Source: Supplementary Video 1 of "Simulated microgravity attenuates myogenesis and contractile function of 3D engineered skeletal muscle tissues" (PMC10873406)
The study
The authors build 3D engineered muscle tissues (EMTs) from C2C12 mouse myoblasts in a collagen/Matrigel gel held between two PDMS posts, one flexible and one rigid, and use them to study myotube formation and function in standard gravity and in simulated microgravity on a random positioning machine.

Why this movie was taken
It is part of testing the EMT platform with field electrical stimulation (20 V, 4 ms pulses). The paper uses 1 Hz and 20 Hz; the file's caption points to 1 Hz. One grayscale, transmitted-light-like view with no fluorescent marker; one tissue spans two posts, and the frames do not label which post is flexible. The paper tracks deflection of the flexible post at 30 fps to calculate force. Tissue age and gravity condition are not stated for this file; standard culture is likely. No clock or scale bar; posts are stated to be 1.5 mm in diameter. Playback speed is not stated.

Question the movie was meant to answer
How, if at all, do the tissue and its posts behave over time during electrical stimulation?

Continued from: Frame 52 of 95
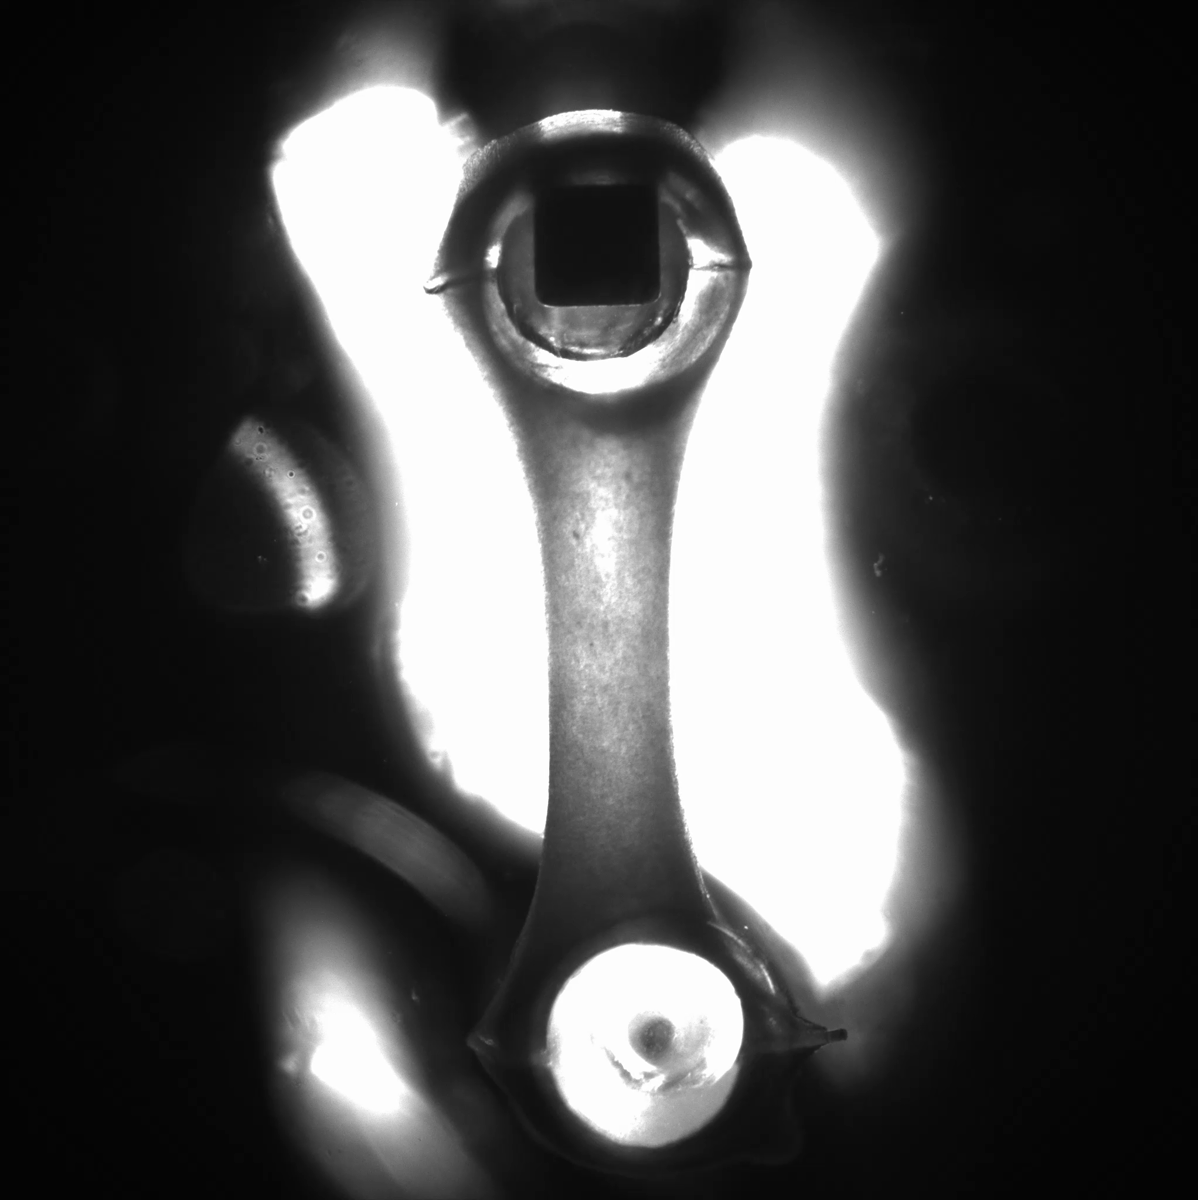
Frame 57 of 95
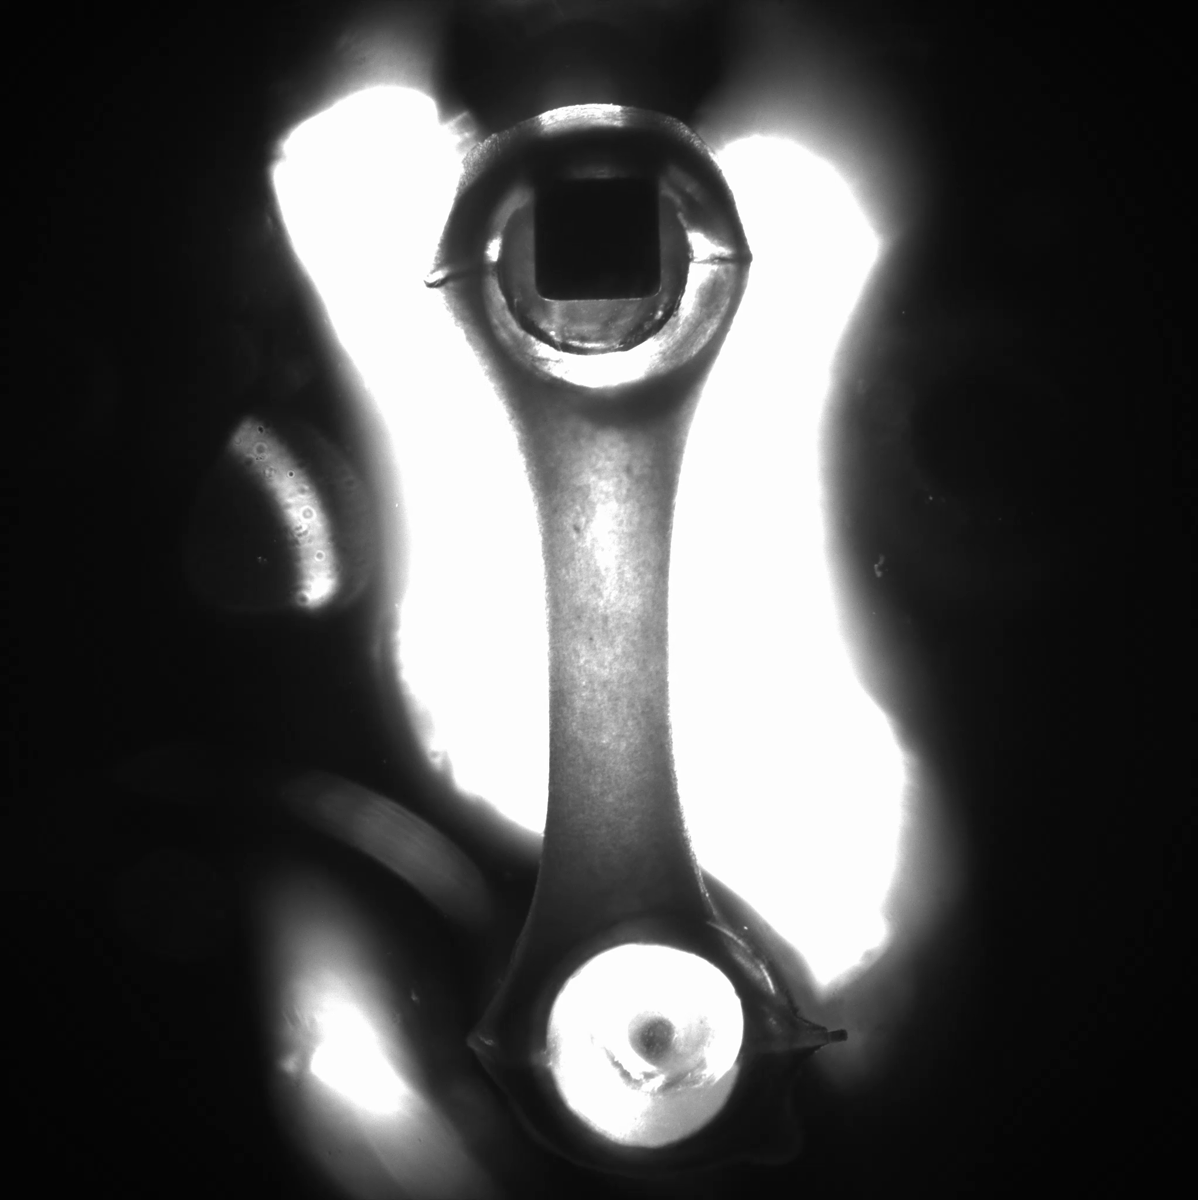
The myotubes pass the peak of their second twitch and are relaxing again, completing a second pull and the start of its recoil. The flexible post moves about 0.035 mm further toward the fixed post in the first step, turns back straight away without the one-frame pause seen before, and gives back roughly 0.08 mm. The fixed post stays put. The dark speck has again lost half of its displacement while the post has lost only a third, so the tissue on the fixed-post side lets go first, as in the first twitch.

The peak comes about 3 frames after onset, or 0.1 s at 30 frames per second, much like the first twitch. It lies near 0.24 mm from the starting position, but this pull began about 0.02 mm from that position. Measured from the rest just before each pull, both twitches bend the post by about 0.22 mm. There is thus no visible potentiation and no fatigue. Calcium is probably being pumped back into the sarcoplasmic reticulum, detaching cross-bridges so the bent post can stretch the strip. Two such equal twitches strengthen the case for pacing near 1 Hz, though the pulses remain unmarked.

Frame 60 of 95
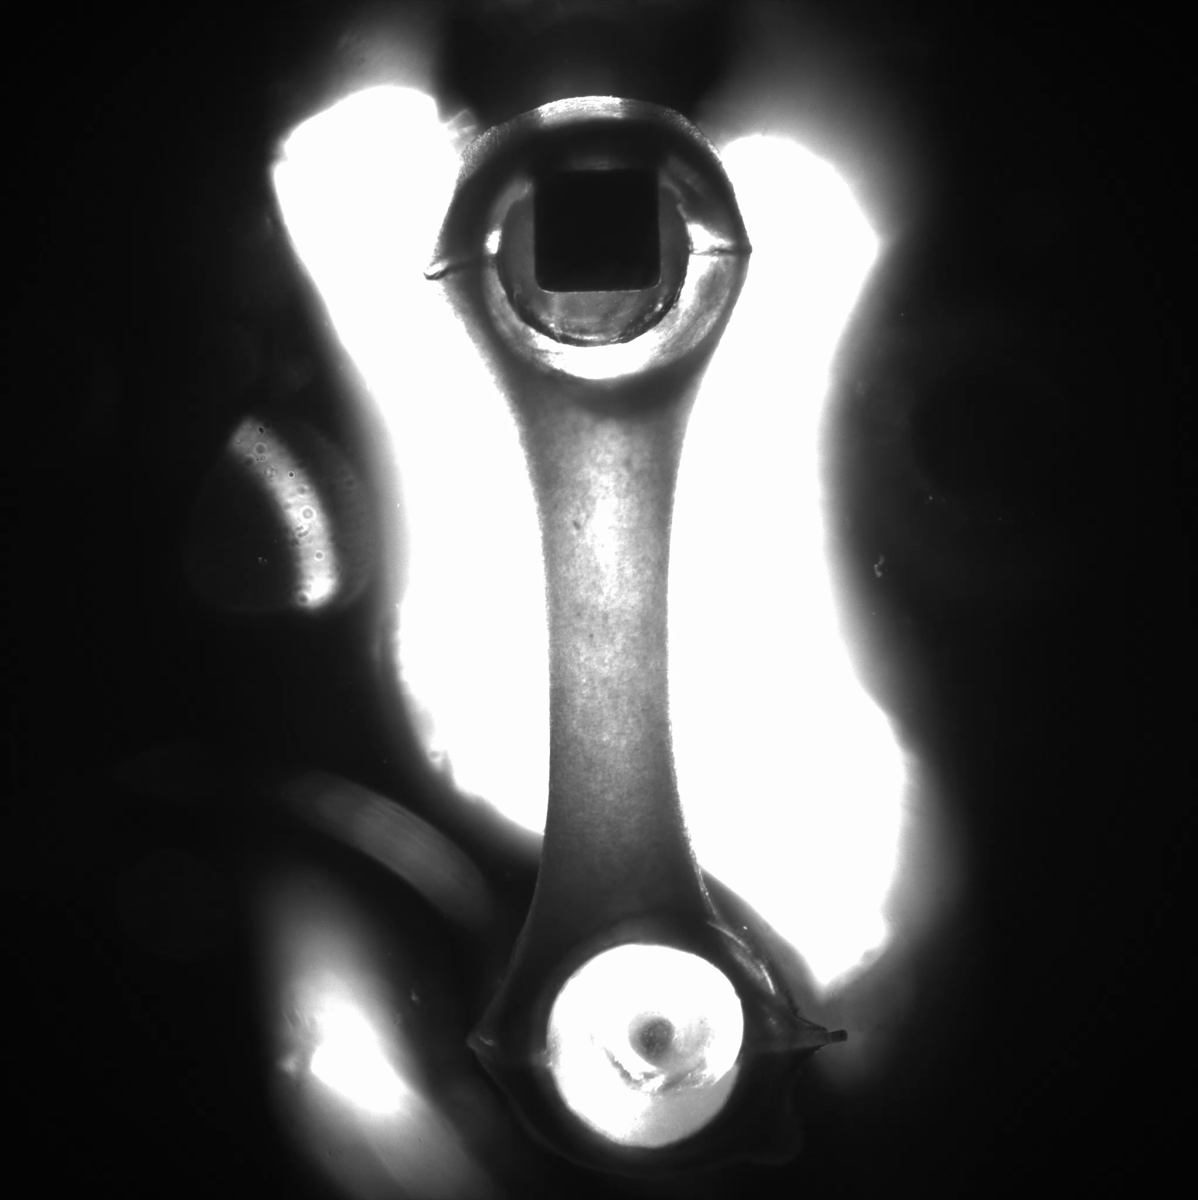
The myotubes are well into the relaxation of their second twitch, and the bent post is drawing the strip back out. The flexible post and its collar move about 0.06 mm away from the fixed post, in nearly even steps of about 0.02 mm, while the fixed post stays put. Roughly two thirds of this twitch is now recovered, leaving about 0.075 mm above the rest that preceded it. The dark speck returns by nearly half as much as the post, so re-lengthening is now shared about equally between the short stretch next to the flexible post and the longer stretch beyond the speck.

The twitch passes half relaxation 5 to 6 frames after its peak, or about 0.18 s at 30 frames per second, slower than its rise of about 0.1 s. The sarcoplasmic reticulum is probably still lowering calcium, with cross-bridges detaching under the post's pull, though gel drag may contribute. Relaxation is no slower than in the first twitch, so calcium clearance shows no sign of failing.

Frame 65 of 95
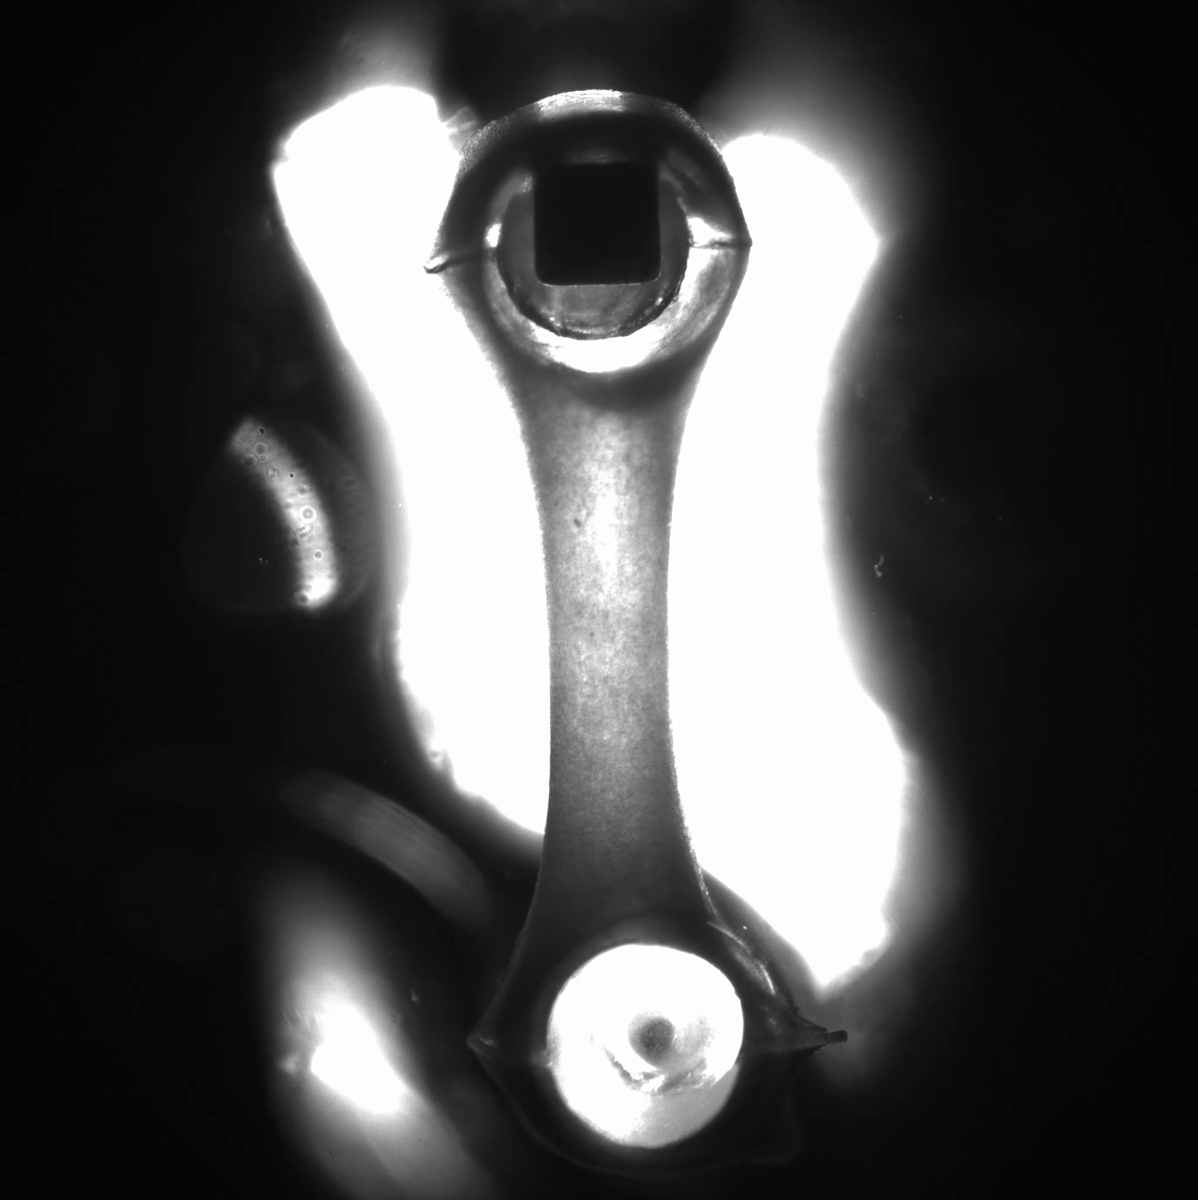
The myotubes are entering the slow tail of their second relaxation, with the post's elastic recoil still stretching the strip. The flexible post and its collar move another 0.05 mm or so away from the fixed post, in steps near 0.01 mm, about half the size of those in the last interval. The fixed post stays put and the dark speck returns only slightly, so nearly 90% of the peak deflection is recovered, leaving perhaps 0.02 mm.

The first twitch slowed in the same way at this stage, about 0.5 s after onset at 30 frames per second. This repeat suggests that the sarcoplasmic reticulum clears calcium about as well as before, leaving few cross-bridges to resist the post, whose own restoring force is also fading. Gel viscosity may again contribute. No new pull interrupts the relaxation, as expected near 1 Hz; if the 32-frame interval holds, the next should begin around frame 82.

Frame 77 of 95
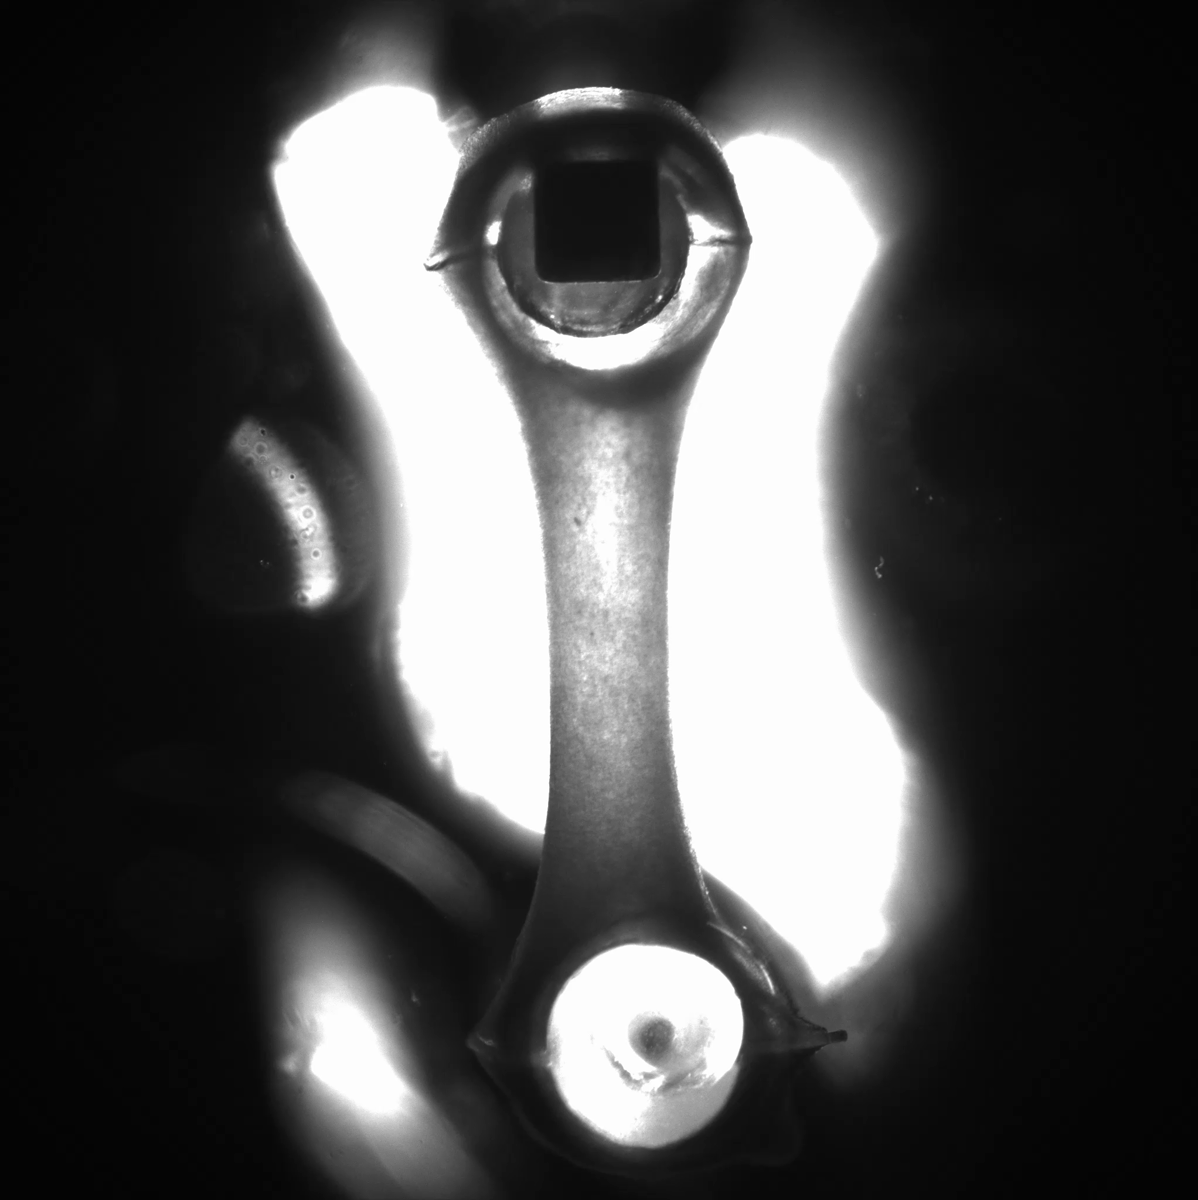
The myotubes come back to rest after one faint extra pull. Over about frames 66 to 68 the flexible post reverses and moves roughly 0.006 mm toward the fixed post, and the dark speck moves almost as far. The shortening therefore lies mainly in the middle of the strip, beyond the speck, and the collar edge away from the speck again leads. A similar pause came about half a second after the first twitch began, at 30 frames per second. The same few myotubes are probably contracting weakly on their own, though a timing tied to the stimulus is possible.

The strip then lengthens again, ever more slowly, and the post ends about 0.02 mm further out than at the last note. It rests about 0.025 mm short of its starting position. That is about the same residue as before the second pull, so shortening does not build up from one beat to the next. Calcium is therefore probably cleared and cross-bridges released well within each cycle, with a slow tail left over in the gel, the post or the cells, and no slipping at the anchors.

At 30 frames per second, this is 0.9 s after the second onset with no third large pull, still consistent with pacing near 1 Hz.

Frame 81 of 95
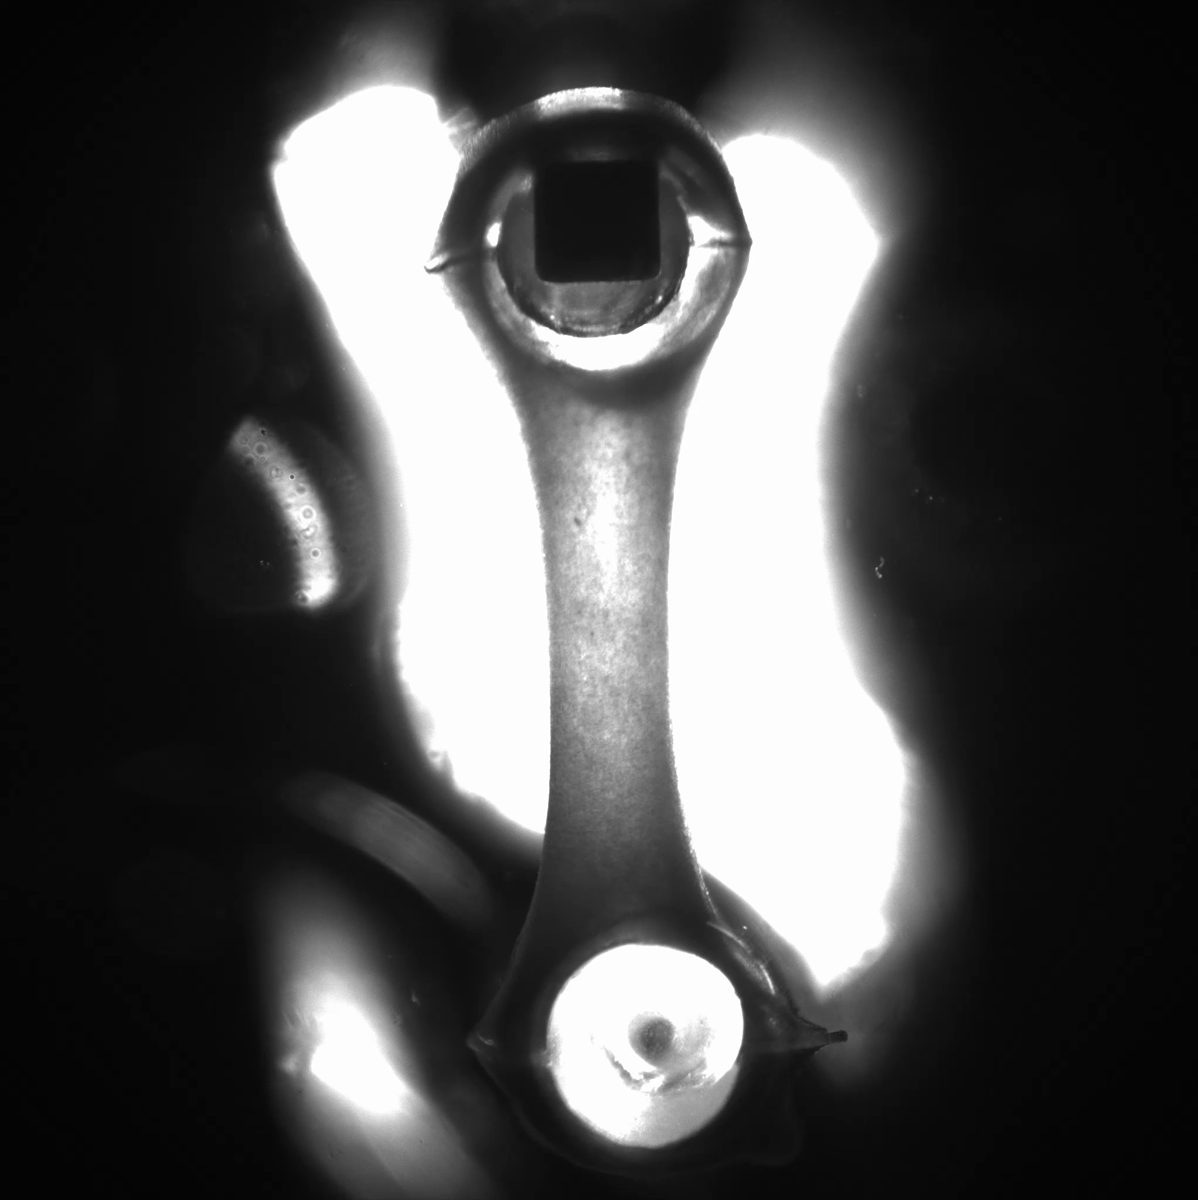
The myotubes rest through most of this interval and then appear to start a third pull in its last step. Until then the flexible post creeps out by less than 0.01 mm and the dark speck stays put, so calcium is probably held in the sarcoplasmic reticulum while resting tension balances the post. The collar's side ridges then move about 0.02 mm toward the fixed post and the post about half as far, while the fixed post stays still.

The shift is small, but both earlier twitches began this way. The ridges travel further than the post in the same frame, so the collar's edges may tighten as it takes up load, probably as calcium release begins in many myotubes. The frame rate is too low to say that they move first.

If real, this onset comes 31 frames after the second, one frame before the forecast and within timing precision. At 30 frames per second, the two intervals are 1.07 and 1.03 s, which strengthens the case for pacing near 1 Hz. Stronger bending of the post is still needed to confirm the twitch.

